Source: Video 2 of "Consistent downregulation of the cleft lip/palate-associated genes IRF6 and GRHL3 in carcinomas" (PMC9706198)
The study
The authors measure IRF6 and GRHL3 in normal and cancer cells, then use lentivirus to force expression of either one in cancer cell lines and test growth, epithelial-mesenchymal markers, migration and differentiation.

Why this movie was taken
It is one of three scratch assays comparing migration. The cells are SCC-68, a human oral squamous cell carcinoma line, transduced to overexpress IRF6 and sorted for GFP from the vector. A confluent monolayer in a 96-well plate was scratched with a 20 µl pipette tip, washed, given fresh medium and imaged on an IncuCyte S3. Single panel, greyscale transmitted light, no fluorescent marker shown. Six frames, at 0, 2, 4, 6, 8 and 10 h (clock printed). Printed scale bar 600 µm; printed field 1.46 x 1.97 mm.

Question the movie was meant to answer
How do the cells on each side of the cell-free gap behave over 10 h, and how does the gap change?

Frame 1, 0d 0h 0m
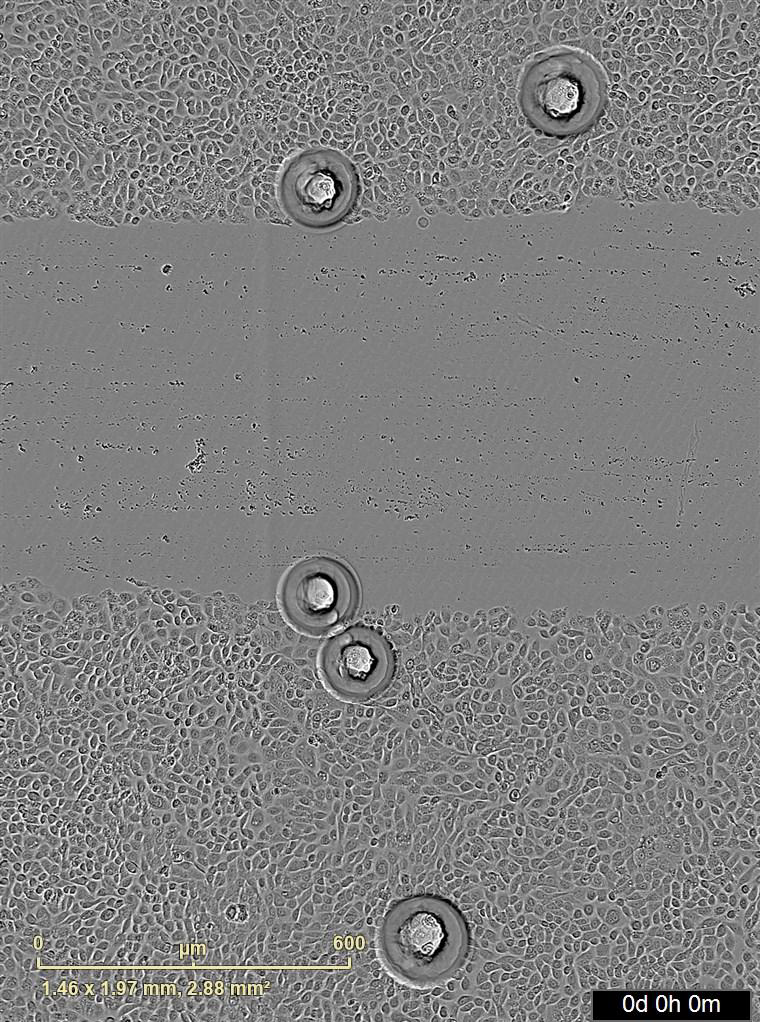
These SCC-68 oral carcinoma cells form an epithelial sheet whose cells grip the plastic through integrin adhesions and, in keratinocyte-derived lines generally, each other through cadherin junctions and desmosomes. The scratch has removed neighbours from one side of the edge cells. In other epithelia, that loss of contact, together with signals from damaged cells, activates Rac and actin polymerisation. Front cells then extend lamellipodia and pull on the substrate, while followers move up behind them through intact junctions. IRF6 drives keratinocyte differentiation and also shapes migration: human keratinocytes lacking it differentiate poorly, close scratches late and tend to move as single cells, although their growth rate is unchanged (PMC8514984). The experiment asks what forcing its expression does to migration in these cancer cells; that needs comparison with the control movie.

At 0 h the sheet is wounded but has not yet responded. Both sides are crowded with small polygonal to short spindle-shaped cells, and the margins are fairly straight, about 0.7 to 0.8 mm apart. The close-up shows compact, rounded border cells without broad lamellipodia, as expected just after wounding. No spread cells occupy the gap, only rows of specks along the scratch, probably cell remnants or scored plastic. The large ringed discs, probably bubbles or droplets, hide the cells beneath, including parts of both margins.

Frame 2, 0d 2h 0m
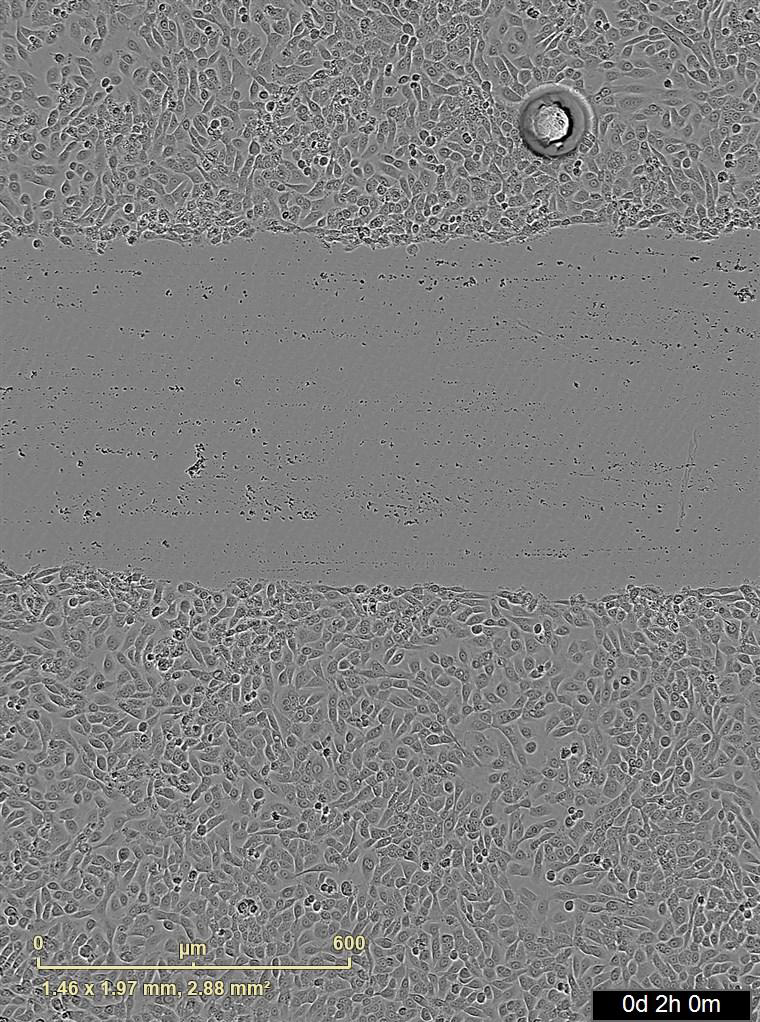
The sheet has begun to close the wound as a connected front. Both margins have advanced by very roughly 35 µm, narrowing the gap to about 0.67 mm. No single cells have broken away into it. Along much of the border, cells have flattened and stretched parallel to the wound, giving a smooth contour without obvious fingers or broad lamellipodia. That shape could reflect a contractile actomyosin cable shared across junctions, or simply tension along the edge. Small lamellipodia may still be present, unresolved here.

Deeper cells have changed as well: many are now longer and more spread, with pale areas between them, so the movement probably combines relaxation of crowded cells with early crawling. Recovery from scratching and washing could contribute. Granular clusters and small rounded cells have become more common at the margins and within the sheet, probably stressed, dying or loosely attached cells. Four of the five discs have vanished, leaving cells beneath, which supports bubbles.

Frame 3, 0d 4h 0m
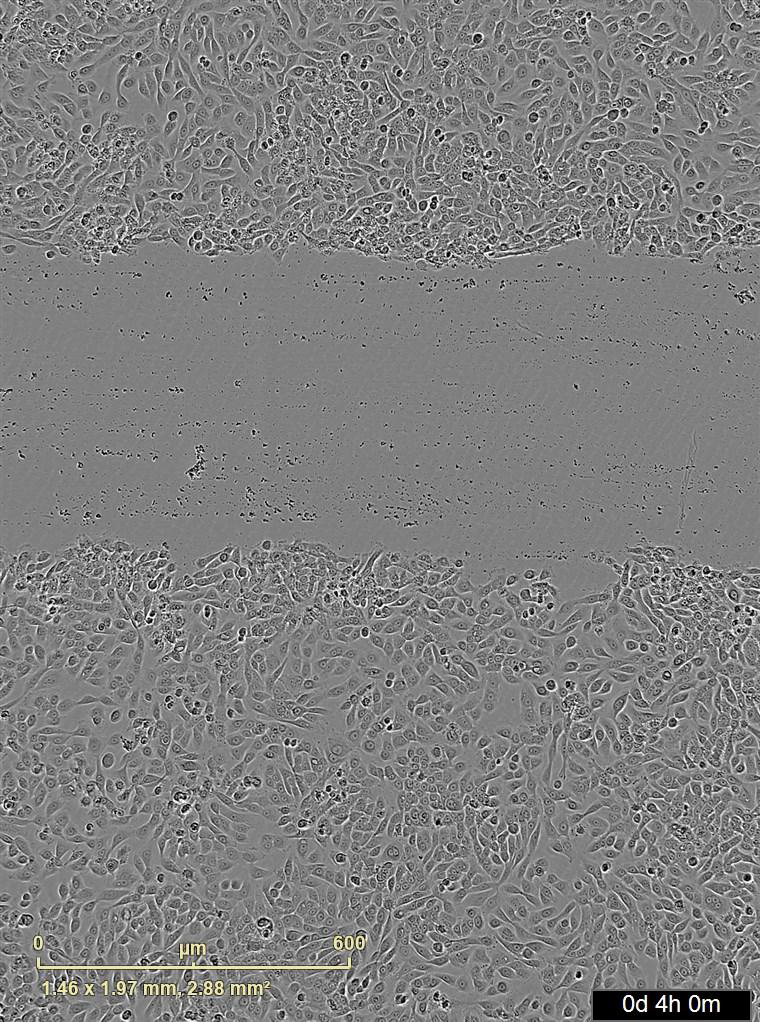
The sheet keeps closing the wound collectively, but its two fronts now move unequally. The lower margin has advanced roughly 50 µm, up to about 85 µm in places, and the upper about 25 µm, narrowing most of the gap to about 0.59 mm. No cells have clearly detached ahead of the front, so neighbours probably remain mechanically coupled.

The lower border has lost its smooth contour: blunt groups of cells move forward while one stretch barely advances, leaving a notch. Local differences in adhesion, damage or traction could cause this. Along the upper border, one taut strand of elongated cells still runs parallel to the wound, but beside it the edge has become indented, with some cells pointing into the gap. Crawling therefore probably contributes more than a continuous contractile cable, though lamellipodia remain unresolved.

Behind both fronts, elongated cells and pale spaces suggest that the sheet is spreading to supply the advance; four hours is too short for proliferation to explain much of it. Deep movement is not yet uniformly toward the wound: one vacuolated cell far behind the lower front has moved about 40 µm away from it.

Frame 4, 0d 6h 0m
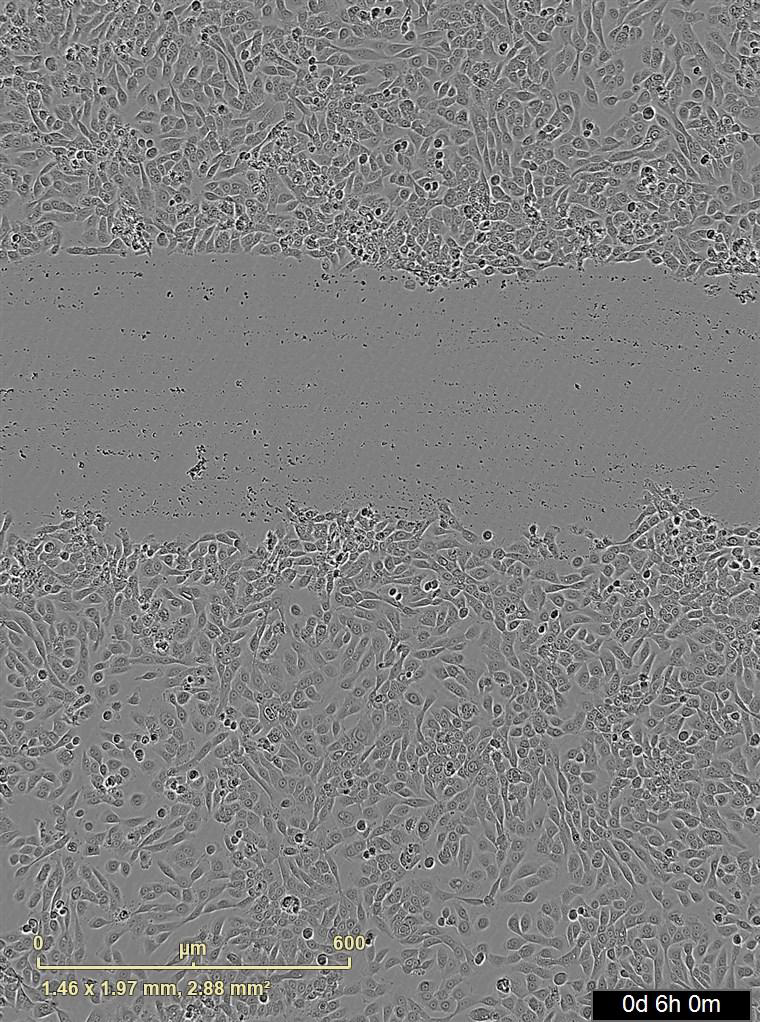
The sheet continues to close the wound, still as a connected front, and the imbalance between its sides widens. The lower margin has advanced about 65 µm on average, from under 20 to over 100 µm, and the upper about 20 µm, so the gap is now about 0.5 mm wide. The pace of closure resembles the previous interval.

The lower cells now push out broad, blunt protrusions. One beside the notch has gained over 100 µm and carries elongated cells at its tip. The notch itself has filled forward by about 90 to 100 µm, though it still sits behind its neighbours, while another stretch of this front advanced only about 15 µm. This favours local crawling and traction, with followers probably drawn along through junctions. Along the upper border, cells have passed the position of the earlier taut strand, which weakens the case for a lasting contractile cable there. Elsewhere on that border, where the front barely moved, a few cells lie stretched end to end along the edge.

Far behind the lower front, pale spaces have widened and deep cells move, unevenly. One trinucleate cell, about 0.65 mm from the edge at 4 h, has moved some 125 µm toward the wound, at least keeping pace with the front ahead of it. The vacuolated cell that had moved away from the wound has come back by nearly 50 µm and slid as far sideways. Part of the deep sheet therefore advances with the front while another part drifts back and forth.

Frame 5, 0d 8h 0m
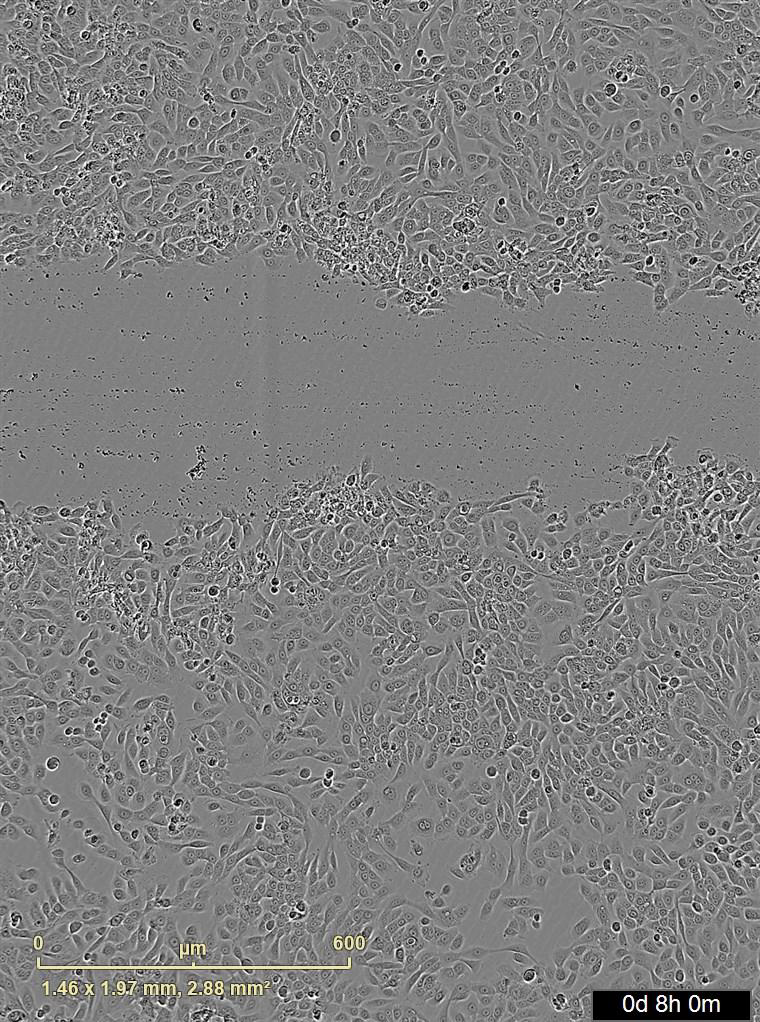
The sheet is still closing the wound collectively, and the upper front now contributes somewhat more. It has advanced about 30 µm on average, up to about 60 µm, against about 50 µm for the lower. The lower front has become very uneven: some parts gained 70 to 120 µm while one stretch did not move at all, so a shallow bay has begun. The gap spans about 0.55 mm there and little over 0.3 mm between opposing lobes. The upper border has become blunt and lobed, with cells pointing into the gap, which again fits local crawling better than one contractile cable.

Along the lower front, a thin strand of elongated cells beside the former notch has reached forward while staying joined to the sheet, suggesting pull through intact junctions. Granular clusters remain at the advancing lobes, probably debris and stressed cells carried along.

Well behind the lower front, cells have rearranged around shifting pale spaces. The trinucleate cell moved another 110 µm or so toward the wound, while the vacuolated cell, behind a different part of the front, hardly advanced. Several round cells lie in tight pairs there. Some may be newly divided daughters, but dying or loosely attached cells could look similar, and two-hour sampling cannot separate them. Migration and spreading probably still drive most of the closure.

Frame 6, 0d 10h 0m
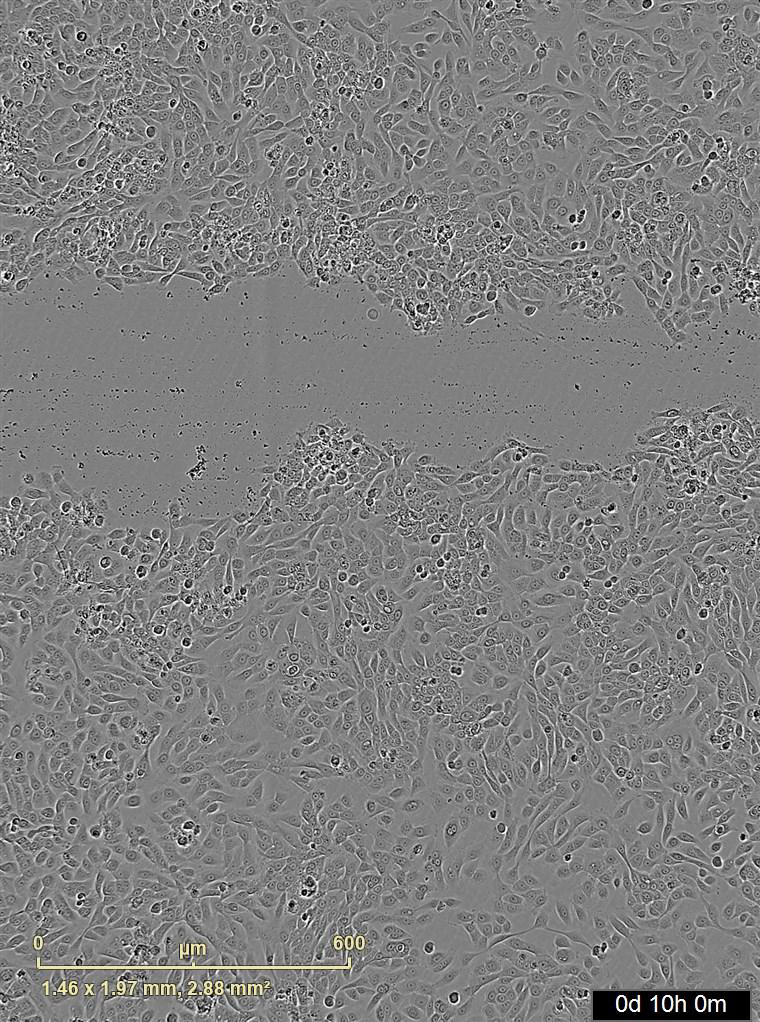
The sheet ends the movie still closing the wound collectively, with its fronts unequal and increasingly scalloped. The upper front has advanced about 40 µm. Much of the lower front has gained 55 to 115 µm, its largest lobes most, but the lagging stretch beside one lobe gained little, leaving a deep bay. Such local variation fits crawling groups pulling their neighbours better than uniform contraction of the whole edge. Some cells along the bay's rim lie stretched parallel to it. In other epithelia, outward-bulging edges tend to crawl and inward-curving ones to contract an actin cable (PMC12527913), so both modes could operate here; actin is not visible. No spread cells have clearly broken away, so junctions probably still hold.

Far behind the lower front, recognisable multinucleate and vacuolated cells have shifted some 40 to 75 µm toward the wound, and some neighbours are elongated along that direction. This strengthens the case that deep cells move with the front. The trinucleate cell has covered about 300 µm since 4 h, matching the front ahead of it. Tight round pairs persist, so some division remains possible.

At 10 h, the gap ranges from roughly 0.12 to 0.48 mm. IRF6-transduced cells therefore still migrate; only the control can show whether IRF6 slowed them.

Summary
SCC-68 carcinoma cells here behave as a coupled epithelial sheet: front cells probably crawl over the plastic by actin-driven traction and pull followers through cell-cell junctions. At 0 h the new margins are straight and compact, about 0.7 to 0.8 mm apart. By 2 h both have advanced by some 35 µm, with many edge cells flattened along the wound, while deeper cells spread and granular clusters become common. From 4 h the fronts become uneven. By 6 h the lower one pushes out broad lobes and an early notch fills forward; from 8 h a different stretch stalls and becomes a bay. Cells pass the upper border's taut strand by 6 h, and that border is lobed at 8 h. This pattern favours local crawling over a lasting contractile cable along the whole edge, although lamellipodia and actin are not resolved. Some cells over half a millimetre behind the lower front advance as fast as the front itself, others hardly at all. At 10 h the gap remains open, about 0.12 to 0.48 mm wide. Spreading and migration probably explain most closure; any contribution from division is uncertain.

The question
The movie answers the descriptive question clearly. Cells on both sides advance as continuous fronts, and no spread cells are clearly isolated in the gap. Between 0 and 10 h the upper front gains about 0.15 mm on average (0.1 to 0.24 mm), the lower about 0.27 mm (0.13 mm in its bay, nearly 0.4 mm at its furthest lobe). The gap loses about 55% of its width. The 2 h frame shows the smooth early edge; those at 6, 8 and 10 h show lobes and lagging stretches. In the control companion movie the gap goes from about 0.75 to 0.13 mm, losing roughly 80%, so IRF6-transduced cells closed more slowly in these fields, as the movie legend says. One field of each cannot show how large or reproducible the delay is, or whether it reflects migration, adhesion or growth. In keratinocytes, losing IRF6 also delays closure, but with cells scattering singly (PMC8514984); here a slower sheet stays together, so IRF6 level may not relate simply to speed.

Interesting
First, the lower front outruns the upper, especially from 4 to 6 h and at some lobes. The control's lower front is also faster (about 0.34 against 0.27 mm), so this need not come from IRF6; local density, scratch damage or substrate could cause it. I am confident of the difference here, not its cause. Replicate wells with mapped initial density and plates rotated before scratching would test it.

Second, granular clusters appear by 2 h and later sit at several advancing lobes, though also deep in the sheet. The control shows them too, so they probably reflect the culture or the scratch rather than IRF6. They could be dying cells whose signals promote migration, or debris carried forward. The association is moderately convincing, its meaning uncertain. Annexin V and caspase-3/7 dyes, then caspase inhibition, could separate these.

Third, deep movement is patchy while pale spaces open behind the lower front. One trinucleate cell, about 0.65 mm back, travels some 300 µm from 4 to 10 h and keeps its distance from the front. A vacuolated cell elsewhere moves away, returns and gains only about 65 µm in 10 h. In other tumour and epithelial sheets, coordinated motion spreads backward from the wound edge (PMC4109844). Tension may pass through junctions here, or cells may spread independently. Movement is fairly secure, coupling a guess. Ten-minute imaging with velocity maps, E-cadherin blockade and an unwounded control could distinguish them.

